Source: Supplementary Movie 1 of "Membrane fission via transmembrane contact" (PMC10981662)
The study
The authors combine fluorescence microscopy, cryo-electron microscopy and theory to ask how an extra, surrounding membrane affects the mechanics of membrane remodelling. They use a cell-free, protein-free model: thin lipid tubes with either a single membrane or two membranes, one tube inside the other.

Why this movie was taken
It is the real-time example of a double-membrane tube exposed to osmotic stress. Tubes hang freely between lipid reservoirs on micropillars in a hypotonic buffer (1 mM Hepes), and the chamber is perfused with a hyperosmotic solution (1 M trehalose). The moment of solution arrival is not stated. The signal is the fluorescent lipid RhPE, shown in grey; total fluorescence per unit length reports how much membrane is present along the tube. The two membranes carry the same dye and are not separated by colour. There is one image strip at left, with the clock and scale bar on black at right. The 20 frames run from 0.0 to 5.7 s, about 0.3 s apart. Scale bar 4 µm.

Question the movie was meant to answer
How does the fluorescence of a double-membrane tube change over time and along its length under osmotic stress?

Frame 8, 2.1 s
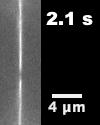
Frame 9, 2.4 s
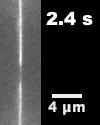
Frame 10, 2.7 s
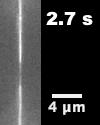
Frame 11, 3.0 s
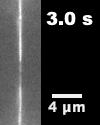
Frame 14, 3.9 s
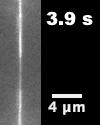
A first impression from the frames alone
Growth of the thin segment appears to saturate at a finite length rather than follow simple drag-limited spreading. Seen: lengths of about 1.1, 2.2, 2.9, 3.3, 4.1, 4.2 and 4.5 µm at 2.1, 2.4, 2.7, 3.0, 3.9, 4.2 and 5.1 s. Calculated from these: squared length rises by roughly 10 µm² in the first 0.9 s but by only about 3 µm² in the last 1.2 s, so growth falls below square-root-of-time spreading. Taking about 4.5 µm as the endpoint, the remaining distance shrinks roughly exponentially with a time constant near 0.8 to 0.9 s. Inference: the driving force runs down, as if a conserved quantity such as trapped water, or rising opposing pressure or tension, sets how much tube can be thin. This sharpens the choice left open in the notes between drag and balance, in favour of balance.

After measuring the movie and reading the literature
Cut inner membrane tube recoils, slows, nearly stops
In one filmed event, what is probably the inner of two nested membrane tubes snaps and its two ends pull back quickly, then slow almost to a halt within about two seconds, although the film cannot tell what stops them.

This is one tube and one event, with no repeat in the two other movies. What was seen is solid; what causes it was not tested.

The first reader saw the thin stretch of a double-membrane tube open quickly and then almost stop. That is real. Fitting both edges in eleven frames gives a gap that grows from 1.4 to 4.5 µm, while speed falls about eightfold, from 2.4 to 0.3 µm/s. An exponential approach to about 4.4 µm fits far better than square-root, linear, power-law or logarithmic growth, and noise on square-root growth rarely imitates it. A true standstill is not shown: slow creep remains in the last six frames whichever frame is left out, and the remaining tube breaks at 5.4 s.

The paper reads the first event as the inner tube breaking inside an intact outer one, so the fronts are probably two retreating stumps. Three details fit. The gap keeps 0.39 of the former fluorescence. A dark notch in the thin tube stays in place throughout and is absent from the background. One bright spot several micrometres behind the upper front travels with it, by about 0.41 of its distance. If that spot rides on the inner tube, the stump between spot and tip shortens by about a fifth. The lower side offered no spot.

Front and spot together reject recoil in an unlimited tube, but an anchored finite tube fits whether strain is uniform or spreads by drag, and the front alone also ties. So growth is limited, yet the choice of balance over drag does not follow.

Trapped water remains possible but weak. The stretches behind the fronts brighten by 6-13%, depending on the baseline. They were already dimming before the break, brightness follows the gap only weakly on one side and not on the other, and the lower side dims again late. Partial lipid loss or changing outer tension would do as well. The membranes share one dye, and the authors concede that fluorescence cannot tell them apart.

Fig. 1b shows this event, slowing included, but no analysis of its motion was found. Its +0.5 s label disagrees with the movie's 0.6 s, so the time constant of 0.73 s could be nearer 0.6 s. A companion paper predicts receding capped inner tubes, without a measured law in the passages read. The addition is modest: a measured recoil for a known process.

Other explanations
1. Spreading thin constricted state with nothing cut. For: same two fronts. Against: step to 0.39 of fluorescence, abrupt start at a pre-existing notch, and the paper's sequential scission. About 0.07.
2. Drag on an effectively unlimited tube (square root). Against: rms 0.34 against 0.08 µm; joint chi2 354. Below 0.03.
3. Constant pull with drag falling as the stump shortens. Predicts steady or accelerating fronts (inference); both decelerate. Below 0.03.
4. Drag-limited recoil of a finite anchored tube. Ties with the exponential (AICc -45.4 against -45.9; chi2 29 against 26). Not excluded; it is one form of the best explanation and directly opposes the first reader's choice of balance over drag.
5. Pinning at obstacles or a residual contact. Both fronts and the distant spot slow on similar times, which argues against it. About 0.1.
6. Continuing osmotic change or outer-tube tension sets the slowdown. Brightness was already drifting before the event and there is no osmotic clock. About 0.15-0.2.
7. Tracking, display or drift artefact. Two trackers agree; background and position steady. Below 0.03.

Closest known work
Nearest: PMC10981662 (source, opened), which pictures this event and mentions inner-tube retraction. Left as new: the measured time course, the co-moving spot, and the rejection of unlimited-drag recoil, for one event.
PMC11617631 (same field, Biophys J 2024; word-searched passages read): predicts sequential inner fission with capped tubes receding under tension inside the outer tube; no measured recoil law in those passages.
PMC6334941 (passages read): theory of a solid sphere in a membrane tube with gap drag; similar friction, no recoil.
PMC10998583 (passages read): inner and outer mitochondrial membranes decouple under force; related geometry, no recoil kinetics seen.
PMC5576516 (listing only, not opened): friction-driven scission of scaffolded tubes; different process.
Nine searches found no measured inner-tube recoil; they cover titles and abstracts of open papers only.

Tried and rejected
Square-root, linear, power and logarithmic growth fit worse than exponential; adding creep does not improve AICc. Dropping frame 8 or truncating the series does not change the endpoint much. Exponential against finite-length drag: tie, so the balance-over-drag claim is dropped. Brightness as a test of trapped water: depends on baseline and inner share, follows gap length on only one side, so that claim was lowered from 0.35 to 0.2. Fixed-pattern notch checked, not supported. Movie 3 kymographs: no similar event.

